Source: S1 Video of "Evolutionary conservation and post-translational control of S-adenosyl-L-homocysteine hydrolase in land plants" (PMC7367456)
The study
SAHH breaks down S-adenosyl-L-homocysteine, a by-product that inhibits the methyltransferases of the cell. Methylation reactions take place in several cell compartments. The authors study where SAHH1 is found in Arabidopsis thaliana leaf cells and, with protein gels, the complexes and modified forms of SAHH in several plant species.

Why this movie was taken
It accompanies the still confocal images of SAHH1 localization. It shows leaf cells of a transgenic line stably expressing EGFP-SAHH1 under the native SAHH1 promoter; leaves came from four-week-old plants. Green is EGFP-SAHH1 (excited at 488 nm, detected at 493 to 598 nm). Red is chlorophyll autofluorescence from chloroplasts (excited at 633 nm, detected at 647 to 721 nm). Single panel, 60 frames, laser scanning confocal microscope with a 20x or 40x objective (which one is not stated here). No clock or scale bar is visible; the frame interval and pixel size are not given. No stress or chemical treatment is mentioned for this movie. A separate movie shows wild type as a control.

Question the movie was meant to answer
Where is the EGFP-SAHH1 signal in living leaf cells, and does its distribution change or stay the same over time?

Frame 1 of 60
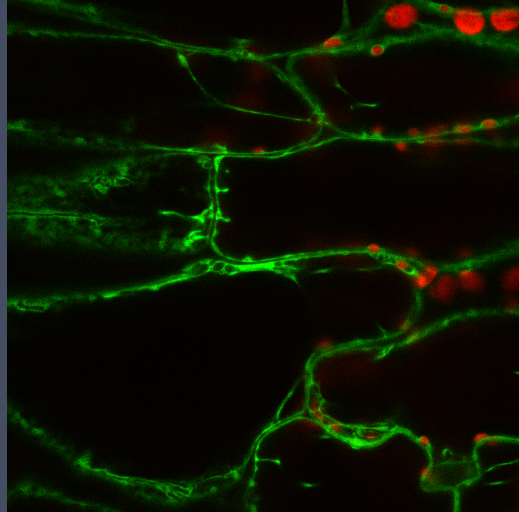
These are living, highly vacuolated leaf cells, probably epidermal, in which EGFP-SAHH1 marks mainly the thin cytoplasm pressed between the vacuole and the wall. SAHH hydrolyses S-adenosyl-L-homocysteine to adenosine and homocysteine, relieving methyltransferase inhibition. Because methylation occurs in the cytosol, nucleus and plastids, the enzyme's location matters, and the movie asks whether that location shifts over time.

At this moment the central vacuoles are dark, while neighbouring cells each contribute a line of EGFP-SAHH1 along their shared borders, with the unlabelled wall between them. The enzyme also fills fine strands and short projections extending into the vacuolar space. Such transvacuolar strands are normally supported by actin and carry streaming cytoplasm, but one frame cannot show flow. Cytoplasm pools at cell corners, where it surrounds rounded unlabelled compartments, possibly organelles or small vacuoles.

Small chloroplasts sit within the cytoplasmic layer; the larger ones probably belong to underlying mesophyll. Their interiors show chlorophyll with little evident EGFP-SAHH1, although strong autofluorescence could hide a weak signal. No nucleus can be identified confidently. The pattern suggests a largely cytosolic pool, but cannot separate soluble enzyme from enzyme associated with the plasma membrane or ER.

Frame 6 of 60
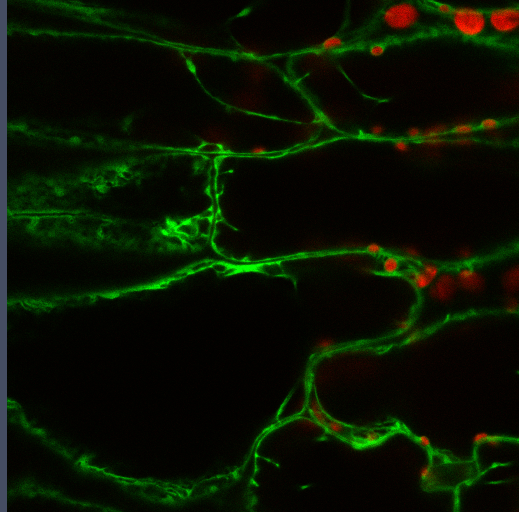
The cytoplasm is actively remodelling while the cell borders hold still, so this is movement inside living cells rather than specimen drift. EGFP-SAHH1 follows the moving cytoplasm. Beside the short end wall, a long projection draws back over the first few frames and the cytoplasm gathers into a denser mesh, while small projections on the other side of the wall lengthen and change angle. The long transvacuolar strand still joins the cortex at both ends, and a swelling near one end creeps along it, consistent with streaming. Such movement is typically driven by myosins on actin, which is not labelled here.

The rounded unlabelled compartments at the lower corner shift and shrink as cytoplasm closes around them, but at least one remains at frame 6, so they are probably organelles or vacuolar lobes being carried about. One small chloroplast in the cluster moves and rounds into focus while most others stay put.

Chlorophyll fluorescence drops by about a tenth in these six frames, while cortical EGFP-SAHH1 does not. Scanning light may be switching on quenching in the chloroplasts, although bleaching could contribute. EGFP-SAHH1 remains cytoplasmic overall, with no visible shift into chloroplasts.

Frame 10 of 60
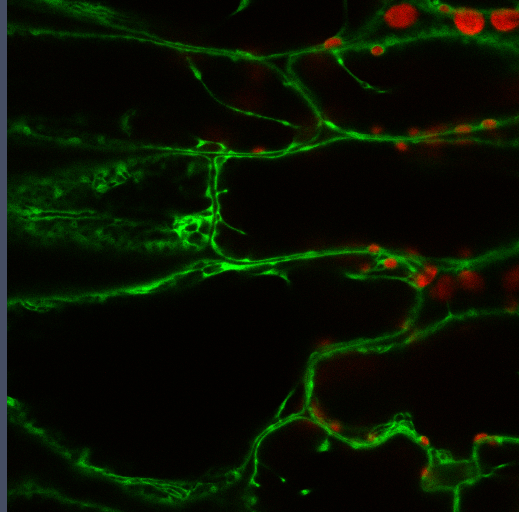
Cytoplasm keeps streaming and being reshaped around stationary walls, and EGFP-SAHH1 travels with it. In the long transvacuolar strand, the swelling near one end moves a little further from the wall in each frame, and more swellings appear toward the other end. This strengthens the case for transport along the strand, probably by actin and myosin. The strand's ends are now faint at the wall; they may have detached or left the optical section.

Beside the end wall, the dense mesh opens into a honeycomb of EGFP-SAHH1-filled cytoplasm around unlabelled compartments, possibly vacuolar lobes or organelles. Similar loops open in the cytoplasm near the lower cell junction. Elsewhere a short projection withdraws, while a strand beside the chloroplast cluster extends and another small chloroplast enters view there.

Chlorophyll fluorescence is still falling but levelling off, about 13% below frame 1, with EGFP-SAHH1 unchanged. That favours a response of the photosynthetic machinery to the scanning light over steady bleaching. Chloroplast interiors still show no clear EGFP-SAHH1 gain. The unlabelled compartments show that the enzyme is excluded from some structures, but not whether it is soluble or membrane-associated.

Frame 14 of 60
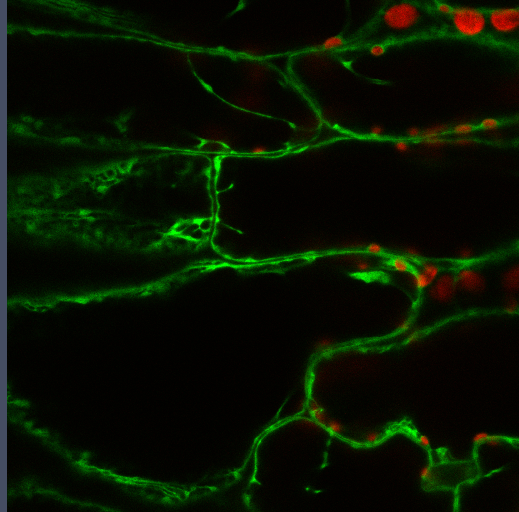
The cytoplasm keeps redistributing along and between strands, and EGFP-SAHH1 follows it. On the long transvacuolar strand, the swelling near the upper wall creeps at first, then advances clearly further by frame 14, while the one at the far end moves much less. Such uneven motion fits intermittent actomyosin-driven transport better than uniform flow. The strand's upper end is visible at the wall again, so its earlier fading was probably a focus effect.

Next to the chloroplast cluster, a thin strand broadens into a dense patch from frame 12 to 14 as a nearby small chloroplast shifts. This is probably pooling cytoplasm, or a cytoplasmic sheet turning into the optical section. The honeycomb by the end wall loses some of its openings and stretches away from the wall. Across that wall, a knob-tipped projection lengthens and tilts.

The bright patch therefore reads as local cytoplasmic accumulation rather than increased SAHH1 expression, and chloroplast interiors still show no evident EGFP-SAHH1 gain.

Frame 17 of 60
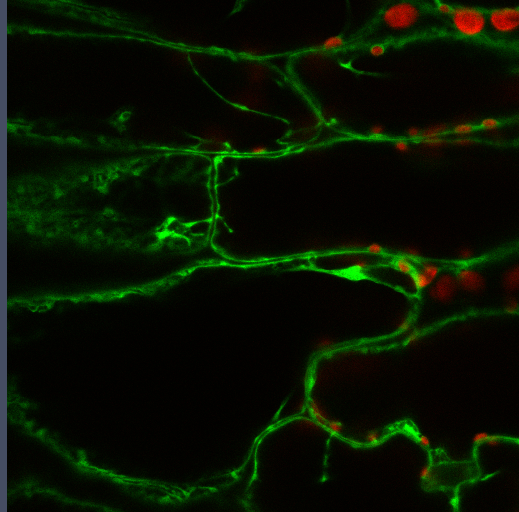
The dense patch beside the chloroplast cluster now looks like cytoplasm carried within a transvacuolar strand. Its EGFP-SAHH1 signal compacts, shifts slightly away from the cluster and becomes spindle-shaped, with visible threads joining it to peripheral cytoplasm on both sides by frame 17. This favours pooled cytoplasm over a sheet merely turning into focus, although an unresolved organelle could lie within it.

On the long strand, the upper swelling speeds up over successive frames and elongates as it travels, while the far end shifts only slightly and develops an angular link to the cortical cytoplasm. This supports local, variable transport, probably actomyosin-driven. At the end wall, the honeycomb opens into a branched web around a dense knot, still tethered to the wall; the nearby cortical arch also breaks apart, as strands rearrange.

EGFP-SAHH1 thus changes place with moving cytoplasm, without clearly changing compartment: chloroplast interiors show no evident gain.

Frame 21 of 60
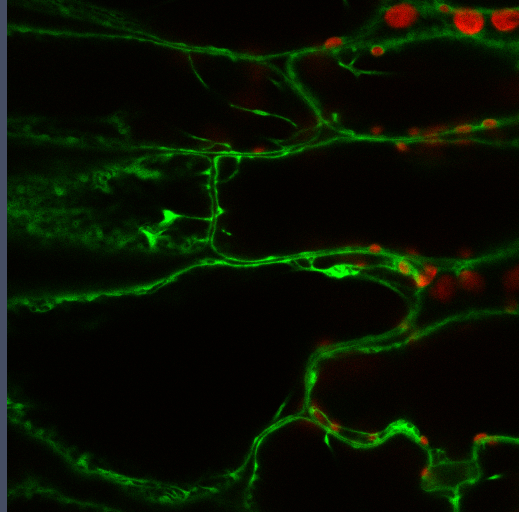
The cytoplasm keeps splitting and rejoining through thin bridges, carrying EGFP-SAHH1 with it. Beside the end wall, the knot resolves over these frames into two dense masses: one stays tied to the wall by a straight strand, while the other moves away, its connection no longer visible. Across that wall, a bent projection becomes a loop joining the adjacent border. Such rearrangements probably reflect actin cables shifting and bundling beneath the cytoplasm.

On the long strand, the swelling slows sharply after its burst at frame 17, covering a quarter of that distance per frame on average, but keeps its direction. Stop-and-go travel again fits intermittent motor-driven transport. The stretch behind it thins out of view by frame 21 and may have broken or left the optical section. Below the lower junction, a projection lengthens until frame 19; at frame 20 only its base and a separate far fragment remain, so it broke or tilted out of focus rather than simply withdrawing.

The spindle-shaped mass drifts further from the chloroplast cluster and shows small unlabelled pockets, favouring cytoplasm packed around organelles or vesicles, although a nucleus cannot be excluded. Chloroplast interiors still show no evident EGFP-SAHH1 gain.

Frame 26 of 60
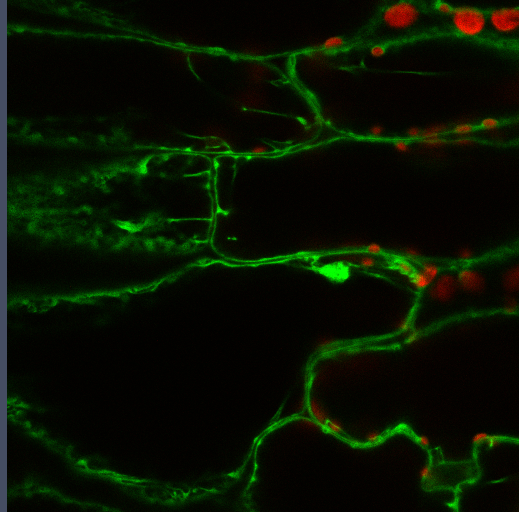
The cytoplasm fuses its separated pools again and ships them onward, with EGFP-SAHH1 following. Beside the end wall, the two dense masses rejoin by frame 22, first around a small unlabelled gap, so their earlier split was temporary, or a link lay outside the optical section. The merged mass then spreads and moves away from the wall while its tether lengthens, fading near the mass by frame 26. Across the wall, the loop opens at frame 24, leaving a free projection.

On the long strand, the swelling continues to the far end and nearly reaches the cortical cytoplasm, as expected if strands deliver material between regions, probably by actomyosin.

The spindle-shaped mass rounds up and bulges into the vacuolar space as its internal pockets become indistinct. Cytoplasm may be packing around an organelle, possibly a nucleus, but near-saturated signal hides the interior. Elsewhere, a thick cortical pool over a wall bend thins, so accumulation remains local. Chloroplast interiors still show no evident gain.

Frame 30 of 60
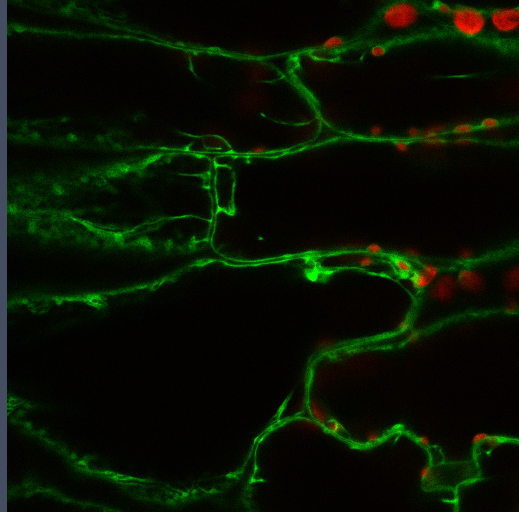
The cytoplasm delivers its travelling pools back to the cell cortex and draws them into new strands, with EGFP-SAHH1 following. On the long strand, the swelling meets the cortical cytoplasm, flattens and is gone as a distinct body by frame 30, leaving a bowed strand. This completes the delivery and fits actomyosin-driven streaming.

The rounded mass near the chloroplast cluster becomes two lobes by frame 28, shifts further from the cluster, then shrinks into an irregular knot joined to the cortex. Such splitting and shrinking makes my suggested nucleus unlikely and favours pooled cytoplasm, although some may have left the optical section.

Beside the end wall, the tethered mass thins into a long, curved, forked strand. Across the wall, a stub and a faint strand join into a handle-shaped loop, by fusion or by moving into focus. An isolated dot drifts away from the wall, probably a strand cut in cross-section.

EGFP-SAHH1 rims some small chloroplasts more clearly, but their interiors show no evident gain.

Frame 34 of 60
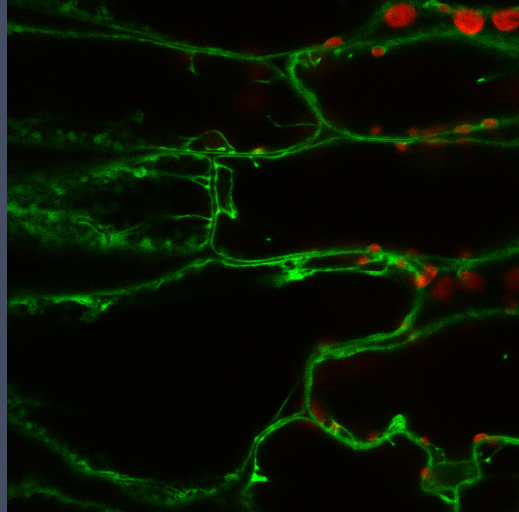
The cytoplasm is rerouting its connections while the walls stay fixed, and EGFP-SAHH1 follows. The knot near the chloroplast cluster creeps further along the cortex, flattens and opens around unlabelled pockets. Its trailing strand loses a thin extension to the side wall below the cluster after frame 30, then joins the cortex beside a small chloroplast. Shifting attachment points probably reflect remodelling actin bundles, pulled by myosin-driven flow.

The forked strand at the end wall separates by frame 33, leaving a stub at the wall and a frayed mass within the cortical layer, while another strand with a dense swelling appears nearby, formed there or moved into focus. The projection near the lower junction empties its thick base into a fine strand spanning the corner. Cytoplasm also piles into a knob at the wall bend that thinned earlier, so pooling is reversible.

EGFP-SAHH1 signal over one small chloroplast, on the border just beyond the end-wall junction, rises about fourfold from frame 30 to frame 34, probably from cytoplasm passing over it. Other chloroplast interiors show no evident gain, so redistribution remains cytoplasmic.

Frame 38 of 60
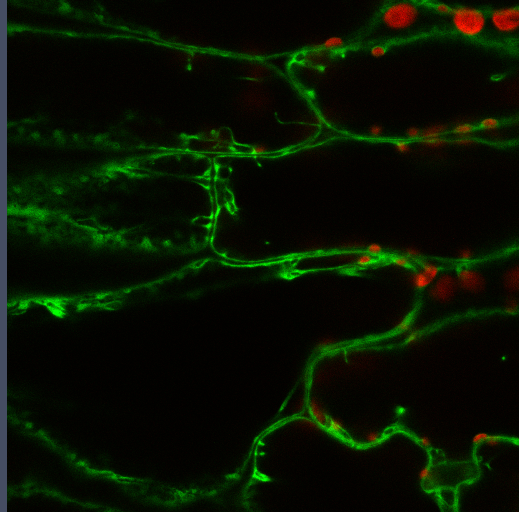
The cytoplasm is breaking thin bridges and pulling material back toward the cortex, and EGFP-SAHH1 goes with it. Across the end wall, the handle-shaped loop thins and opens by frame 36, leaving a small loop near one attachment and a ring-tipped projection at the other, which then stretches into a fork. A break followed by recoil under tension, or drawn-in actin bundles, would explain this, though the middle could have left the optical section.

In the neighbouring cell, the dense swelling spreads into streaks and merges with the cortical layer, another delivery like that on the long strand. Along the border below, a cytoplasmic pool moves steadily away from the end wall while a streaky one appears behind it. The knob at the wall bend narrows to a stalk, leaving a dot with no visible connection.

Signal over the small chloroplast by the upper wall fades, supporting passing cytoplasm rather than import; chloroplast interiors show no evident gain.

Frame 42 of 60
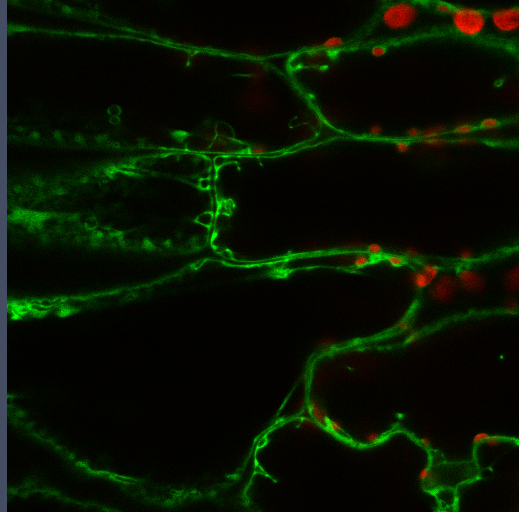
The cytoplasm is folding into closed loops and thin shells around unlabelled space, and EGFP-SAHH1 outlines them. In the vacuole of the cell above the end-wall junction, where a single small, thick ring was in focus until frame 37, a faint blur at frame 39 resolves into two adjoining, round, thin outlines by frame 41. Since ring-like signal was already there, these need not be newly formed. They may be vacuolar bulbs, tonoplast folds with cytoplasm between the membranes, known from Arabidopsis leaf epidermis (PMC4411111). Strands cut in cross-section or moving into focus could look similar.

At the end wall, the fork rounds into a cluster of loops, while a hooked projection on the opposite side closes into a triangular one. At the upper junction, a strand bridges the corner by frame 39 but is gone at frame 42. The free strand nearby curls and shortens, as if it had lost tension or actin support. Along the lower border, the dense pool keeps moving away from the end wall, opening around unlabelled pockets as it goes.

Chloroplast interiors show no evident EGFP-SAHH1 gain.

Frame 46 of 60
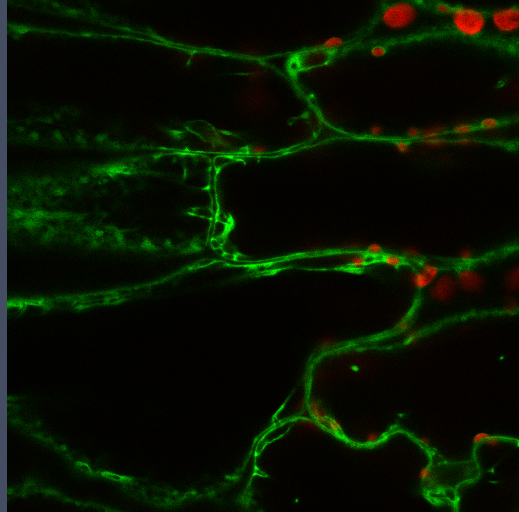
The cytoplasm is taking apart some of its loops while closing others, and EGFP-SAHH1 is redistributed with it. Of the two rings in the vacuole, the smaller is gone by frame 43, and the larger fades to a blur by frame 45 and is lost by frame 46. A mobile bulb leaving the optical section or a bulb collapsing would both fit, so their identity stays open.

At the end wall, the loop cluster draws in and then thickens into a dense mass nearer the corner, where cytoplasm opens around unlabelled pockets. On the other side, a small loop and the triangular loop both open, the latter into a fork. At the upper junction, a free arm joins the cortex by about frame 43, enclosing a faint chlorophyll-containing body, probably an out-of-focus chloroplast. Along the lower border, the dense pool moves on out of view and a streaky one follows, suggesting sustained actomyosin-driven streaming.

Chloroplast interiors still show no evident EGFP-SAHH1 gain.

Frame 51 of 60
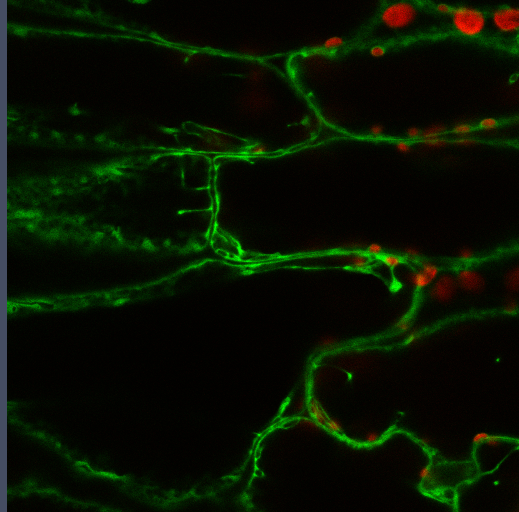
The cytoplasm is pushing out new projections while drawing older loops back into the cortex, and EGFP-SAHH1 goes with both. Beside the chloroplasts on the lower border, a small bump at frame 47 grows into a stalked, dense knob reaching into the vacuolar space by frame 51, while the chloroplasts stay put. Cytoplasm flowing in along extending or sliding actin bundles probably drives this.

At the upper junction, the arm that had closed around the faint chlorophyll-containing body detaches by frame 47 and shortens stepwise into a thick pool at its base, as expected for a strand under tension. The dense mass at the end-wall corner shrinks, then spreads into an open web spanning the corner; across the wall, the fork narrows to one knob-tipped projection.

In the cell below the chloroplast group, a dense dot in the vacuole gains a thin, curved link to the cortex at frame 49, which supports a strand tip whose stalk lay out of focus. EGFP-SAHH1 signal again overlaps the edge of the small chloroplast near the end-wall junction from frame 49, next to a dense cytoplasmic pool, so overlying cytoplasm remains the likelier cause than import. Other chloroplast interiors show no evident gain.

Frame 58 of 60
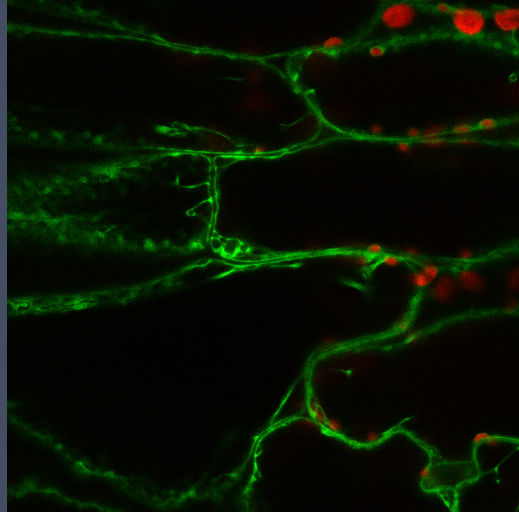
The cytoplasm is dismantling long strands and packing material into corners, with EGFP-SAHH1 redistributed accordingly. The thin strand along the lower border loses its link to the chloroplast group by frame 52, and its free end then draws back stepwise toward the end-wall corner. Release of tension or actin cable turnover would explain this, although part of the strand may have tilted out of focus. The stalked knob beside those chloroplasts reaches the side wall and by frame 53 has drawn out into a short bridge to its cortex. The bridge lets go at frame 54, and its shrinking end is gone by frame 56, a brief contact that could have passed cytoplasm across. A neighbouring strand is left as a separate streak in the vacuolar space from frame 56, possibly on a strand mostly outside the section.

At the end-wall corner, the open web compacts into thick-walled rings around rounded unlabelled compartments, probably organelles or small vacuolar lobes. Across the wall, the knob tip curls into a small ring, then a hook. In the cell above, a looped strand end collapses into a denser tangle by frame 58.

EGFP-SAHH1 still overlaps the edge of the small chloroplast near the end-wall junction, beside pooled cytoplasm; other chloroplast interiors show no evident gain.

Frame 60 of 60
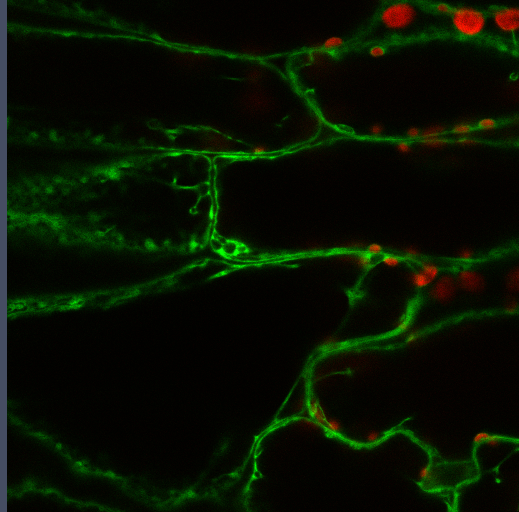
The cytoplasm is building a new bridge across a vacuole, and EGFP-SAHH1 fills it. The streak below the chloroplast group nearly meets a strand from that group at frame 59. By frame 60 they form a knotted strand, with a faint thread reaching the opposite border. This supports my guess that the streak sat on a strand mostly outside the section; actin probably supports it, but tilting into focus could also explain its appearance. The dot in the cell below likewise regains a thin link to its wall.

Elsewhere, the looped strand end opens into a ring, then fades, while the hook across the end wall curls into a nearly closed ring. The corner cytoplasm still surrounds unlabelled compartments.

Across the movie, EGFP-SAHH1 keeps changing place with the cytoplasm while remaining predominantly cytoplasmic, without evident entry into chloroplast interiors; the one chloroplast still overlapped by signal lies against pooled cytoplasm. Nuclear localization remains unresolved, as does whether the enzyme is soluble or membrane-associated.

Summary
EGFP-SAHH1 fills the thin cytoplasm between the large vacuole and the wall, plus the strands crossing the vacuole. There it probably clears S-adenosyl-L-homocysteine close to cytosolic methyltransferases, though activity is not measured. Throughout the movie the cytoplasm flows and reshapes while the walls and most chloroplasts hold still, and the enzyme goes with it. The frame interval is unknown, so times are frame numbers.

A swelling travels along a long strand in stop-and-go fashion, its step per frame varying about tenfold, and merges with the cortical cytoplasm (by frame 30). A dense pool beside the chloroplast cluster forms by frame 14, becomes a spindle by 17, moves away, then splits and shrinks by 30. Loops and webs at the end wall repeatedly open and close, ending as rings in the corner (46 to 60). A knob bridges briefly to the side wall at 53, and a new knotted strand crosses a vacuole by 60, possibly partly by moving into focus. Known plant streaming suggests actin and myosin drive this, but neither is labelled.

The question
The movie answers this partly. EGFP-SAHH1 is mainly cytoplasmic, in the cortical layer and strands, from frame 1 to frame 60. Its local distribution changes constantly as cytoplasm pools, streams and disperses, but I see no lasting shift between compartments. Total cortical signal is steady until about frame 40, then about 7% lower by the end. Signal overlaps one small chloroplast weakly around frames 16 to 19, strongly around 34, and again from 49 to the end. Each strong episode coincides with adjacent pooled cytoplasm and the middle one reverses, which favours overlying cytoplasm over import. Other chloroplast interiors show no gain, although autofluorescence could hide weak signal. The wild-type movie shows no distinct signal of this kind, as far as its transmitted-light overlay allows. No nucleus is identified confidently, so nuclear localization is untested here. A single optical section also cannot distinguish soluble from membrane-associated enzyme.

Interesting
First, most chloroplasts stay almost still while cytoplasm streams past: 40 frames apart, the chlorophyll pattern still correlates at 0.80, the EGFP-SAHH1 pattern, walls included, at 0.41. In Arabidopsis, CHUP1 and KAC proteins attach chloroplasts to the plasma membrane through short actin filaments (PMC4911103), which may explain this. Imaging an actin marker in wild type and *chup1* mutants would test it.

Second, EGFP-SAHH1 outlines rings in a vacuole (one at frames 34 to 37, two at 40 to 42) and compartments in the corner (46 to 60). They could be vacuolar bulbs, vacuolar lobes or organelles. A tonoplast marker and fast z-stacks would distinguish these from strands cut in cross-section.

Third, chlorophyll fluorescence falls about 13% within ten frames and then nearly levels off, while EGFP-SAHH1 holds. Chlorophyll signal also declines in the wild-type movie, so the fusion protein need not be the cause. Scanning light probably induces photochemical or heat-dissipating quenching; some bleaching is possible. Pre-illuminated leaves should lack the drop.

Fourth, a small polygonal area where borders meet keeps a faint, even signal, about fourteen times that of nearby vacuoles and constant within a few percent. It could be a small cell's edge or cytoplasm seen through the section; a z-stack with a wall stain would tell.

